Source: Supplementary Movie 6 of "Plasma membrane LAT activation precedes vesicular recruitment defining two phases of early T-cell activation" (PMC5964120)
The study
T cells carry LAT, a transmembrane adapter needed for T-cell receptor signalling, both at the plasma membrane and in intracellular vesicles. The authors use several live and fixed imaging methods in Jurkat T cells to ask how each pool contributes to signalling.

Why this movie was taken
It looks at a T cell meeting an antigen-presenting cell rather than an antibody-coated coverslip. A Jurkat cell expressing LAT-Halo (green) and Grb2-GFP (red) is filmed with a Raji B cell pulsed with the superantigen SEE and labelled with the dye PKH26 (blue). Grb2 binds phosphorylated LAT and is used as a reporter of activated LAT. Green and red overlap appears yellow. Single panel, side view, maximum intensity projections from lattice light sheet microscopy. Printed clock 00:00:00 to 00:08:05, read as h:min:s; scale bar 5 µm. The caption mentions one B cell; it does not explain the additional blue object or the second green cell in view.

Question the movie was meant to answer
How are LAT and Grb2 distributed in the T cell during its interaction with the B cell, and does their relation to each other change over time?

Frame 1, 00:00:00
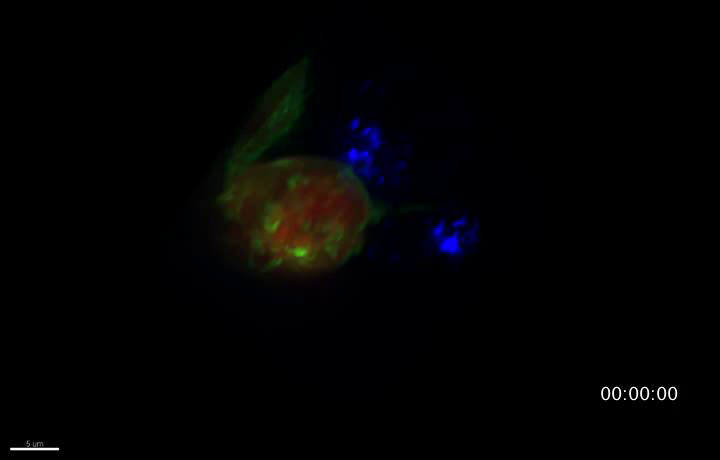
The Jurkat T cell is at or near contact with a superantigen-loaded Raji B cell, but it shows no clear signalling cluster there yet. SEE normally bridges MHC class II on the B cell to the T-cell receptor; Lck and ZAP-70 then phosphorylate LAT, whose phosphotyrosines dock the SH2 domain of cytosolic Grb2. Grb2 gathering where LAT sits would therefore report LAT activation, and the experiment asks where and when that happens, given that LAT occupies both the plasma membrane and vesicles.

For now Grb2 is mostly diffuse through the cell body, as expected of a largely unrecruited cytosolic adapter. LAT outlines the cell faintly and concentrates in patches, the brightest on the side away from the nearer PKH26-labelled cluster; in a projection these could be intracellular vesicles or surface folds. Some overlap with Grb2 is present, but stacking through depth could produce it.

PKH26 appears as clumps, probably internalised dye, so the B-cell edge and the exact contact are hidden. One cluster abuts the T cell's shoulder; a thin LAT-bearing process extends toward the other, possibly a probing protrusion. The elongated LAT-positive neighbour is probably another Jurkat cell. How long contact has lasted is unknown.

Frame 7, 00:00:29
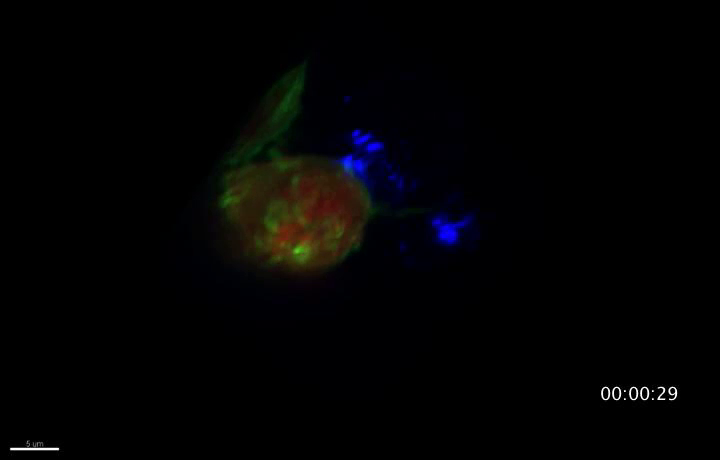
The B cell is pressing or shifting its dye-filled compartments toward the T cell: over about 20 s the nearer PKH26 clumps rearrange, and one brightens right against the T cell's shoulder, slightly overlapping its edge. B cells are known to bring endosomes and lysosomes toward a synapse, but whole-cell movement or rotation would look the same here, and projection makes the overlap weak proof of tighter contact.

The T cell has not answered with a visible signalling cluster. Grb2 stays spread through the cell body and neither it nor LAT builds up at the shoulder, so any LAT phosphorylation there is still too little or too local to detect. LAT patches reshape within seconds while the brightest one stays far from that contact, which fits mobile vesicles or ruffling membrane. LAT-rich ridges sharpen at the T cell's end beside the elongated neighbour, and a small LAT-bearing projection appears between those two cells, probably ruffling. The thin process persists, so it is not a momentary extension.

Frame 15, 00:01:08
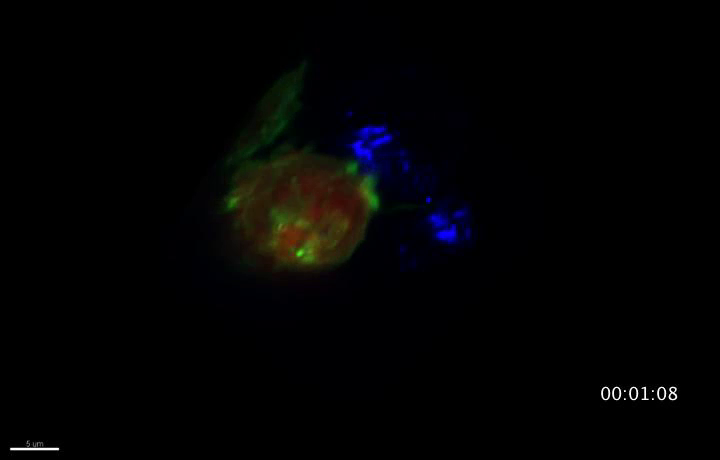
The T cell now responds at the face toward the B cell by concentrating LAT there, and LAT leads Grb2. LAT along this edge creeps up from about 00:00:24, then climbs steeply after 00:00:53: a small patch appears at the shoulder and a larger one, about 3 µm long, bulges at the base of the thin process. The rest of the T-cell edge does not brighten, so the change is local. LAT already in the plasma membrane probably gathers there, through trapping by engaged receptors or actin-driven membrane folding; a ruffle seen edge-on could also look brighter without real clustering.

Grb2 rises only slightly, over part of the larger patch, a possible first sign of LAT phosphorylation; most Grb2 remains in the cell body. The brightest internal LAT spot stays on the far side, so no bulk vesicle movement to the contact is visible, though small vesicles could be missed.

The PKH26 clump draws back from the shoulder, which weakens the idea of steady movement toward the contact. Very faint PKH26 suggests a rounded body roughly 12 µm across behind this clump. The other cluster, about 10 µm away, lies outside it, so it may belong to a second B cell.

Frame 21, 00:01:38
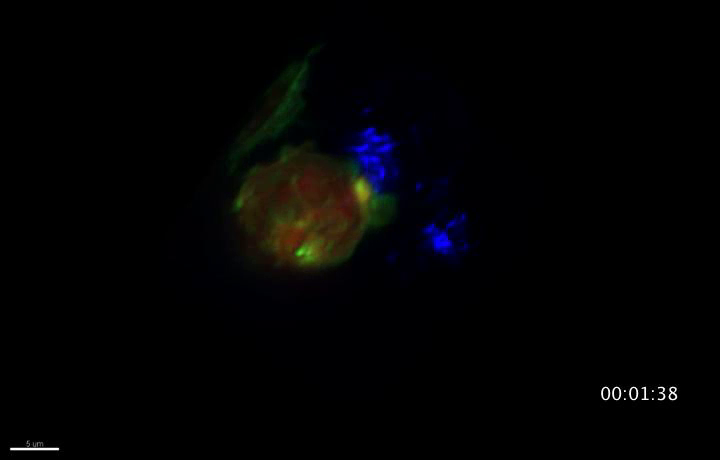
The T cell now appears to activate LAT at the B-cell contact. The separate LAT patches first join into a band along this face, with Grb2 on its inner side. By 00:01:33 the overlap has condensed into a spot 2-3 µm long, bright in both LAT and Grb2, beside the PKH26 clump, which again extends to the contact. Grb2 rises along this face about 20 s after LAT and now stands out above its cytosolic level, as expected if its SH2 domain is binding newly phosphorylated LAT. In reconstituted systems, Grb2 and SOS cross-link phospho-LAT into clusters, which could help compact the spot.

Just beside it, the membrane swells into a bulge about 3 µm wide carrying LAT but little Grb2, probably an actin-driven lamella or a bleb. LAT's presence alone therefore does not recruit Grb2, and signalling seems confined to the contact. The thin process fades from view as the bulge forms.

At the opposite end the T cell draws its edge in by almost 1 µm and a gap opens to the elongated neighbour, so the cell is rounding up as it commits to the B cell.

The brightest internal LAT stays on the far side, favouring a plasma-membrane source for this first cluster, though small vesicles could still contribute.

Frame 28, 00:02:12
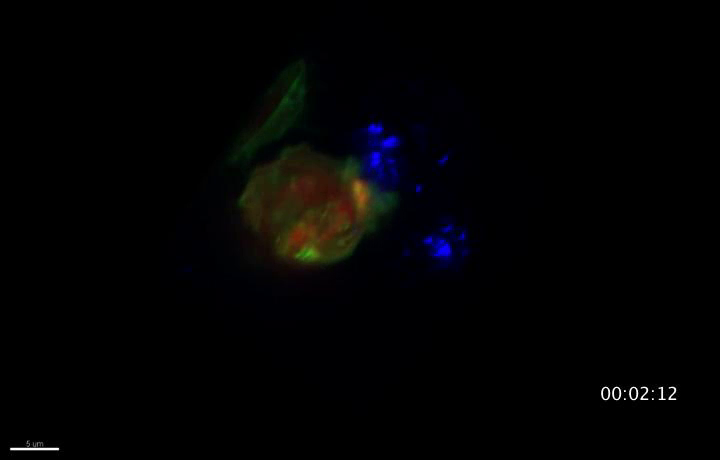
The T cell sustains the signalling cluster at the B-cell contact, and the cluster shifts from LAT-rich to Grb2-rich. The spot lengthens along the interface to about 3 µm. From about 00:01:47 to 00:02:02 its LAT signal weakens while Grb2 holds or rises, and this new balance persists. More Grb2 per LAT could mean that more of LAT's tyrosines are phosphorylated and occupied, or that Grb2 also binds other partners, such as CD28 or Shc. LAT could instead be spreading out or being internalised. Bleaching of LAT-Halo alone fits poorly, because LAT on the far side stays bright.

The bulge, still LAT-rich and Grb2-poor, flattens and broadens, and a second LAT-bearing fold rises on the cluster's other side. The T cell is probably spreading an actin-driven lamella around an active centre. Faint PKH26 overlaps this membrane, but projection may create that.

The brightest internal LAT has not moved toward the contact. In the B cell, the brightest PKH26 clumps now lie farther from the contact, so signalling persists without steady dye-compartment approach.

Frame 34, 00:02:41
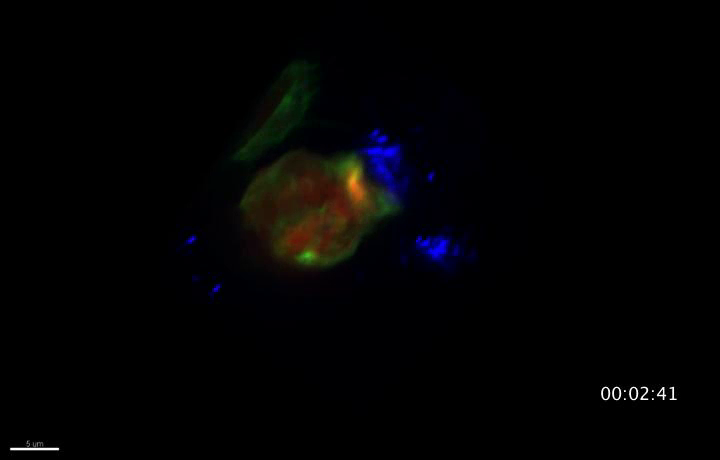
The T cell sharply strengthens Grb2 recruitment at its signalling zone and begins to cup the B cell. The LAT-Grb2 cluster lengthens along the interface from about 3 to 4 µm by 00:02:27, and Grb2 there then roughly doubles above its cytosolic level by 00:02:41. The cluster extends into the base of the LAT-rich fold, where LAT and Grb2 now overlap strongly, so LAT there is probably newly engaged and phosphorylated as contact spreads. Overlap of a tilted fold with the cluster in projection could add to this.

The cluster is now graded: the end joining the fold is LAT-rich, whereas the older part becomes even richer in Grb2. The earlier shift toward Grb2 therefore persists there, and the new LAT is mostly added beside it. Membrane flow from the fold could supply this LAT; delivery by small vesicles is another possibility.

The broad bulge narrows to a point along the PKH26-labelled edge, and with the fold it frames a face 7-8 µm wide, probably shaped by actin and adhesion. PKH26 spreads along this face, suggesting the B cell conforms to it. The brightest internal LAT still stays on the far side.

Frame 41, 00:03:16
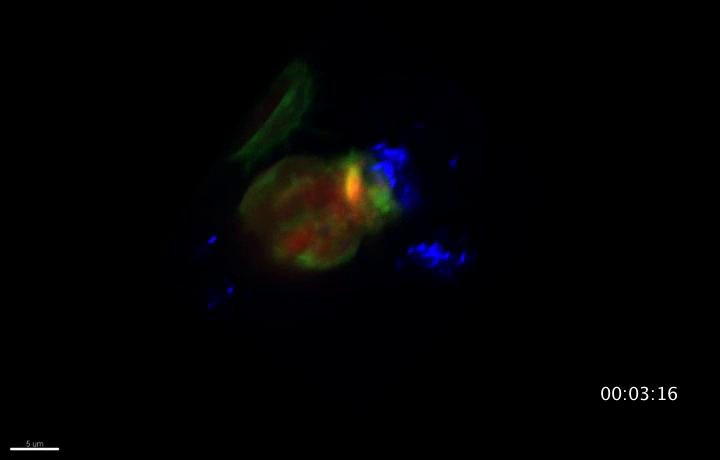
The T cell consolidates its signalling cluster while drawing more LAT to the contact. Between about 00:02:56 and 00:03:06 the uneven, bent cluster becomes a straight, compact rod about 4 µm long, then holds that form. LAT rises by about half in the rod's middle, so the two proteins now overlap along most of it, with one end still Grb2-richer. Grb2 rises too, to the top of its display range, so the more even appearance does not prove that Grb2 per LAT has fallen. A contact turning edge-on would also look straighter and brighter.

The pointed bulge rounds into a LAT-rich lobe reaching past the cluster into the PKH26-labelled area. It remains Grb2-poor, so LAT near the B cell is still not enough to recruit Grb2. The lobe is probably a lamella wrapping the B cell.

The far-side LAT spot loses over 40% of its brightness in about 35 s, while the neighbouring cell's LAT holds steady, so bleaching is an unlikely cause. As it fades, a LAT strand about 4 µm long stands in the cell interior, from near that side to mid-cell, and is gone by 00:03:06. It could be aligned vesicles or a surface fold; it ends about 4 µm short of the cluster, so delivery is possible but not seen.

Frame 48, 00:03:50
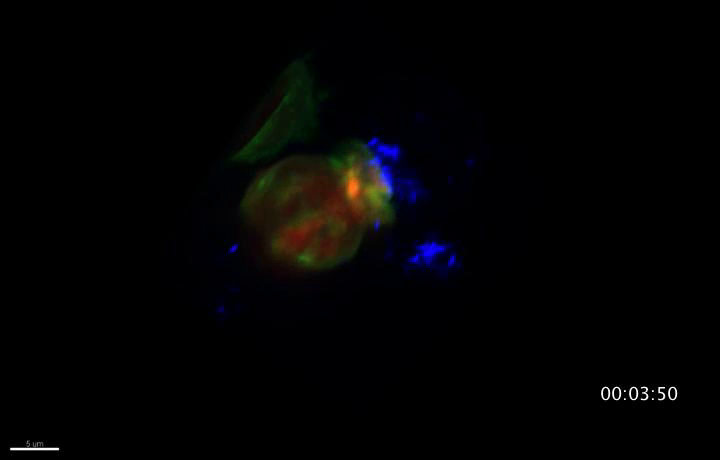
The T cell's signalling cluster contracts as its LAT spreads into a broader contact. The rod holds until about 00:03:20, then loses its LAT-rich end and by 00:03:35 has shrunk from roughly 4 to 3 µm, a size it about keeps. LAT in the cluster falls by about a quarter while Grb2 falls much less, leaving a more Grb2-rich spot. LAT across the whole contact drops by only about a tenth, so most of it probably spreads into neighbouring membrane rather than being internalised. The LAT that remains may stay phosphorylated; Grb2 could also be held by other partners. A tilting contact could shorten the rod, but would not by itself change the LAT-Grb2 balance.

Meanwhile the LAT-rich membrane spreads as a broader cap against the B cell, whose PKH26 now lines its outer edge. Faint Grb2 overlap appears in the formerly Grb2-poor lobe, perhaps new LAT activation, though cytosol filling a thicker lobe could produce it. The bright spot lies about 3 µm behind this PKH26-lined edge, so it may sit in a recessed part of the contact or be moving inward; projection cannot separate these. No far-side LAT visibly travels to the contact.

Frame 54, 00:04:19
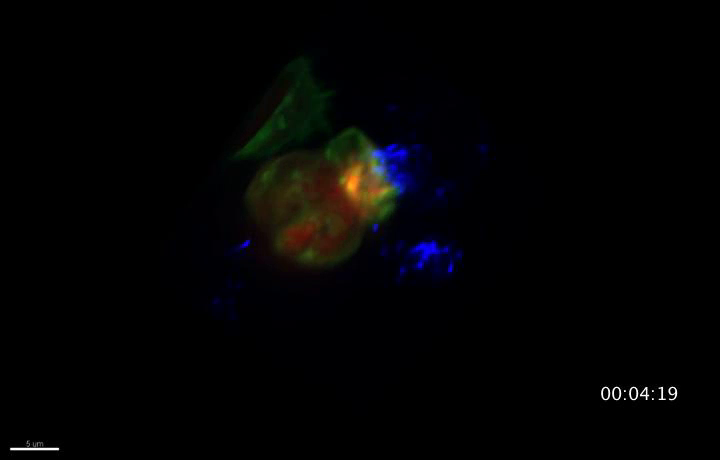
The T cell broadens LAT-Grb2 signalling again, reversing the contraction. The compact, Grb2-rich spot holds until about 00:04:09, then within 10 s it regains LAT, and patchy LAT-Grb2 streaks extend from it across the 3 µm to the PKH26-lined edge. Grb2 above its cytosolic level rises by about a third across the contact, and LAT by rather less, so this is an added wave of recruitment and not just a spreading of the old spot. New microclusters are probably forming across the contact, although a contact tilting toward the viewer would also spread the signal. This favours the bright spot belonging to a wider, folded or tilted contact over simple inward movement.

Beside the cluster, toward the elongated neighbour, the T cell pushes out a lobe about 4 µm wide, with LAT outlining its edge and little Grb2 inside. A thick, cytosol-filled bleb should carry more Grb2, so a thin actin-driven lamella is more likely; its LAT is apparently not recruiting much Grb2. The neighbour, LAT-positive but almost without Grb2, also widens and puts out short spikes.

The far-side LAT patches dim further, but no LAT is seen travelling from them to the contact, so a vesicle contribution remains unproven.

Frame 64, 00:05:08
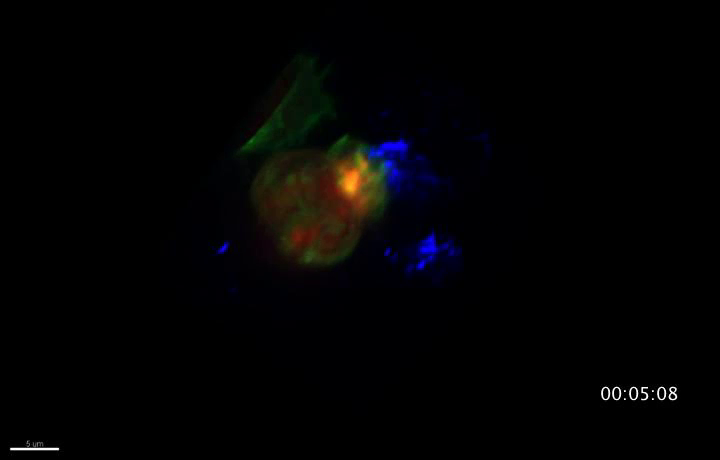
The T cell keeps its LAT-Grb2 centre while the surrounding signal fades. The streaks reaching the B-cell side last until about 00:04:34, then by 00:04:44 blur into a weaker haze, while the main cluster stays bright along about 4 µm. Between 00:04:58 and 00:05:08 it becomes a rounder spot 3-4 µm long, in which Grb2 brightens but LAT does not. From 00:04:44 LAT near the contact falls by almost a fifth and Grb2 by a tenth. Microclusters merging inward on actin flow, as in other T-cell synapses, should have raised LAT in the centre, and none is seen travelling; peripheral disassembly or tilting of the contact fits better.

The side lobe shrinks after 00:04:34, and a LAT-Grb2 patch appears at its B-cell-facing edge, suggesting activation where it meets the B cell. Its retraction fits a transient actin-driven lamella. PKH26 redistributes but remains at this edge.

A thin LAT strand, about 4 µm long, crosses the cell body from about 00:04:39 to 00:04:58, resembling the one at 00:02:51. It may be aligned vesicles or a surface fold, but it does not visibly reach the contact, so it is not evidence of vesicle delivery.

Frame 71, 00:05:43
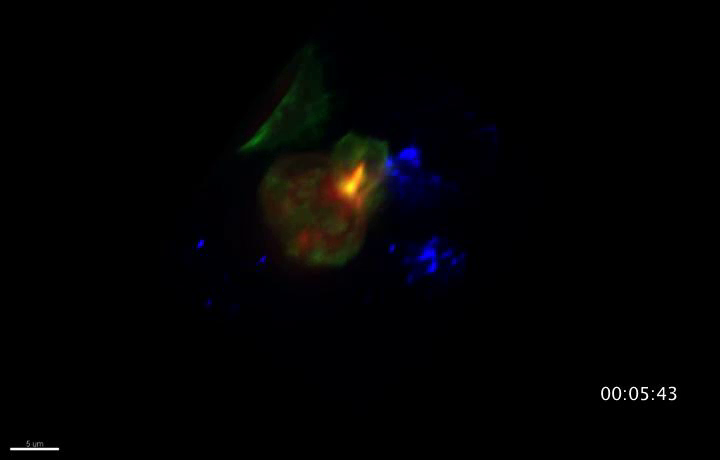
The T cell focuses its LAT-Grb2 signal further and concentrates LAT in it. From about 00:05:18 to 00:05:33 the rounded spot and surrounding haze give way to a sharp, tapered streak 3-4 µm long, and LAT in it rises by about a quarter. Grb2 in the core is at the top of its display range, so the yellower look does not show a more even balance; around the core, Grb2 per LAT is if anything higher than before. LAT near the contact falls slightly over the same period, so LAT is being rearranged into the streak more than newly added. The small patch on the B-cell side disappears as the streak's tip extends in its direction, so microclusters may be merging into the centre. This modestly supports inward gathering, but the patch is not tracked all the way, and a contact turning edge-on would also look thinner and brighter.

The LAT-rich side lobe re-expands to 5-6 µm wide, with a sharp rim and little Grb2, so its retraction was temporary. Renewed actin-driven spreading is likely, and most of its LAT is again not recruiting much Grb2. PKH26 clumps shift outward beside it, perhaps because the B cell is pushed or rearranges. No far-side LAT visibly moves to the contact.

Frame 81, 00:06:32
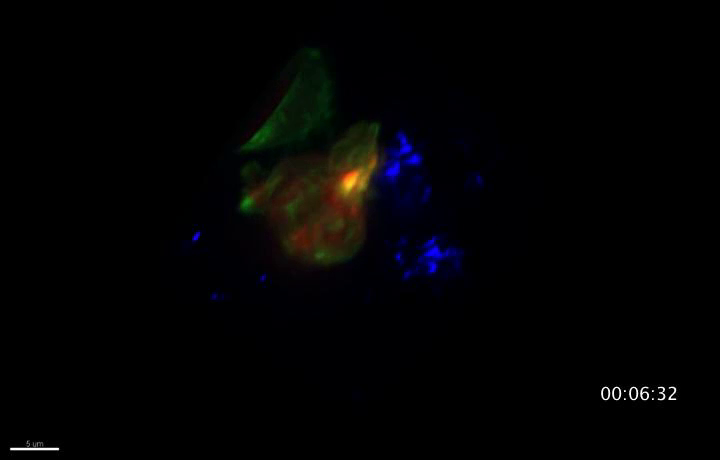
The T cell's contact signal weakens and divides between a compact centre and the membrane facing the B cell. The tapered streak holds, with its brightest LAT at about 00:05:57; then by 00:06:07 it shortens toward 2.5-3 µm and loses LAT, while a thinner LAT-Grb2 arm becomes distinct along the lobe's B-cell-facing edge and persists. Grb2 above its cytosolic level falls by about a quarter across the contact, while the cell body's Grb2 does not, so bleaching alone does not explain it; LAT dephosphorylation, dispersal of clusters or a turning contact could.

The rest of the lobe stays Grb2-poor as it narrows to a point, so LAT is probably being activated mainly where the lobe meets the B cell. A curved lamella seen edge-on could also make this arm. PKH26 clumps rearrange into an arc along this face.

On the side away from the B cell, the T cell pushes out a LAT-rich protrusion, starting as a spot at about 00:05:57 and reaching 3-4 µm. Its tip carries little Grb2, although its base carries some. It could be a ruffle, a bleb or an early uropod.

A small LAT spot inside the cell persists from about 00:06:07 but does not approach the contact, so vesicle delivery remains unsupported.

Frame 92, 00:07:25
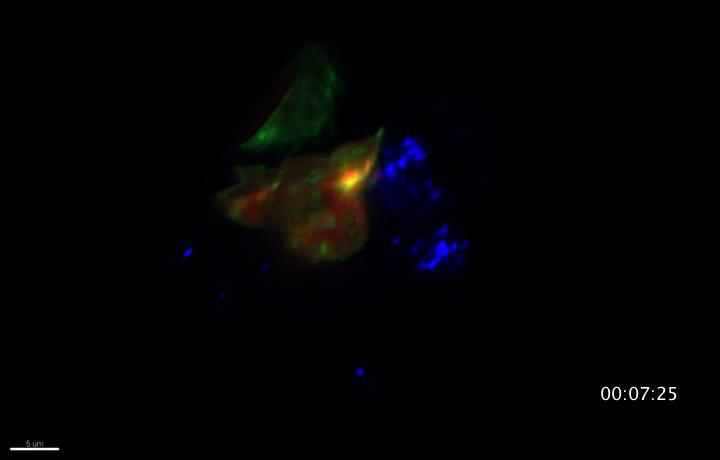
The T cell keeps its signalling centre while reshaping both ends of its body. The compact LAT-Grb2 spot stays bright and in place throughout, and the thin arm along the lobe's B-cell-facing edge persists. By 00:07:25 spot and arm run together as a streak about 4 µm long, with LAT well represented, as the lobe draws out to a sharp tip. Activated LAT therefore remains concentrated along the contact, probably maintained by continuing receptor signalling. PKH26 clumps line up in a row leading to this face, perhaps as the B cell is deformed.

Away from the B cell, the protrusion loses its LAT-rich tip after about 00:06:41, then fills with Grb2 and grows to roughly 6 µm. This favours a cytosol-filled bulge, such as an early uropod or bleb, over a thin ruffle. Its diffuse Grb2 is probably cytosolic rather than bound to activated LAT.

Several internal LAT patches sharpen, but the one nearest the cluster stays 3-4 µm away, so delivery is still not seen.

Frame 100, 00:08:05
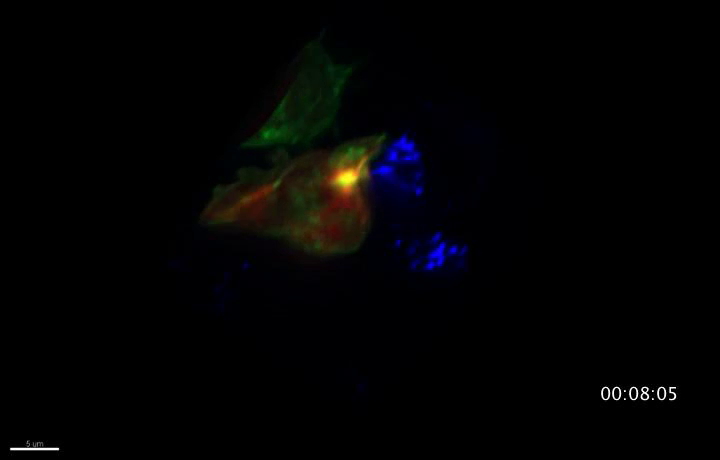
The T cell ends the movie with its activated LAT still focused at the B-cell contact and with more LAT in the cluster. The spot and arm stay joined until about 00:07:45. The spot then rounds to 2-3 µm and its LAT brightens by about 15%, while the arm becomes shorter and fainter. Grb2 in the core is at the top of its display range and Grb2 per LAT around it does not change, so it is unclear whether LAT gains on Grb2 or both accumulate together. Clusters may be gathering inward, though a turning contact could look similar. PKH26 clumps now reach this face, so the B cell is probably still attached.

New LAT patches sharpen in the Grb2-poor lobe by 00:08:00, about 3 µm from the spot. They could be vesicles or folds, but none is seen entering it.

Opposite the B cell, the protrusion lengthens to 7-8 µm and tapers smoothly into the body, favouring a uropod-like rear over a bleb. The LAT-Grb2 streak along it may be a membrane fold, so overlap there need not mean activation.

Overall, LAT gathers at the contact about 20 s before Grb2, both form a cluster within about 100 s and persist together; bulk vesicle delivery is never seen.

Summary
A Jurkat T cell recognises SEE bound to MHC class II on a Raji B cell. From other work, its triggered receptors lead ZAP-70 to phosphorylate LAT, which then recruits Grb2 from the cytosol. At 00:00:00 Grb2 is mostly diffuse and the brightest LAT lies away from the B cell. LAT begins to gather at the contact before 00:01:00 and Grb2 follows about 20 s later, so a compact LAT-Grb2 cluster stands out by 00:01:33-00:01:38 as the T cell rounds up and pulls away from its neighbour. Grb2 recruitment surges from about 00:02:27, and by 00:04:19 about 60% of the cell's LAT and Grb2 signal lies within 5 µm of the cluster, against about 20% at the start, partly because the cell has also spread there. The cluster keeps remodelling: a straight rod at 00:03:16, a shorter, Grb2-rich spot at 00:03:50, spreading streaks at 00:04:19, a tapered streak at 00:05:43 and a rounded spot at 00:08:05. Grb2 at the contact declines after about 00:05:43 but stays concentrated. Meanwhile the T cell extends LAT-rich, Grb2-poor membrane around the cluster, probably actin-driven lamellae, and from about 00:05:57 it grows a protrusion opposite the B cell, reaching 7-8 µm. The T cell thus probably maintains a dynamic synapse while polarising its whole body.

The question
The movie answers this partly. LAT and Grb2 start largely separate, then LAT and, shortly after, Grb2 concentrate at the B-cell contact within about 100 s of filming (compare 00:00:00, 00:01:08 and 00:01:38), staying together to 00:08:05. Their relation changes: the first patches are LAT-dominated, and Grb2 per LAT more than doubles between 00:01:18 and 00:02:12. Later changes are uncertain, because Grb2 in the cluster's core exceeds its display range from about 00:02:51; the apparent return toward LAT at 00:05:43 and 00:08:05 need not be real. Much LAT elsewhere has little matching Grb2, so activation appears local. Early clustering without movement of the bright far-side LAT favours a plasma-membrane source. That far-side LAT dims quickly around 00:02:51-00:03:06, while the neighbouring cell's LAT stays steady, so it may later be redistributed; no transfer to the contact is seen, and small vesicles could be missed. Projection, one cell and an unknown contact start limit the conclusion; Grb2 is only an indirect reporter of phospho-LAT.

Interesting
First, LAT-rich lobes beside the cluster stay mostly Grb2-poor (00:01:38, 00:05:43). Lamellae may explore the B cell without sustained receptor triggering, or phosphatases may keep LAT there inactive. I am fairly confident of the pattern, not the cause. Volumetric imaging with phospho-LAT staining, a membrane marker and CD45 would test it.

Second, LAT leads Grb2 at the contact by about 20 s. In single microclusters other work finds LAT and Grb2 arriving together (PMC7870797), within 2 s in one study (PMC9718779). LAT-bearing membrane may fold against the B cell before its LAT is phosphorylated, or weak early Grb2 may be lost in the cytosolic signal. Confidence is moderate. A membrane marker and unsaturated 3D ratios would separate these.

Third, the far-side LAT fades while LAT at the contact rises, and a thin LAT strand briefly stands in the cell interior (00:02:51). This could be vesicles leaving that store, but the strand stops about 4 µm short of the cluster and may be a surface fold, so confidence is low. A vesicle marker or photoactivation of the far-side LAT would distinguish them.

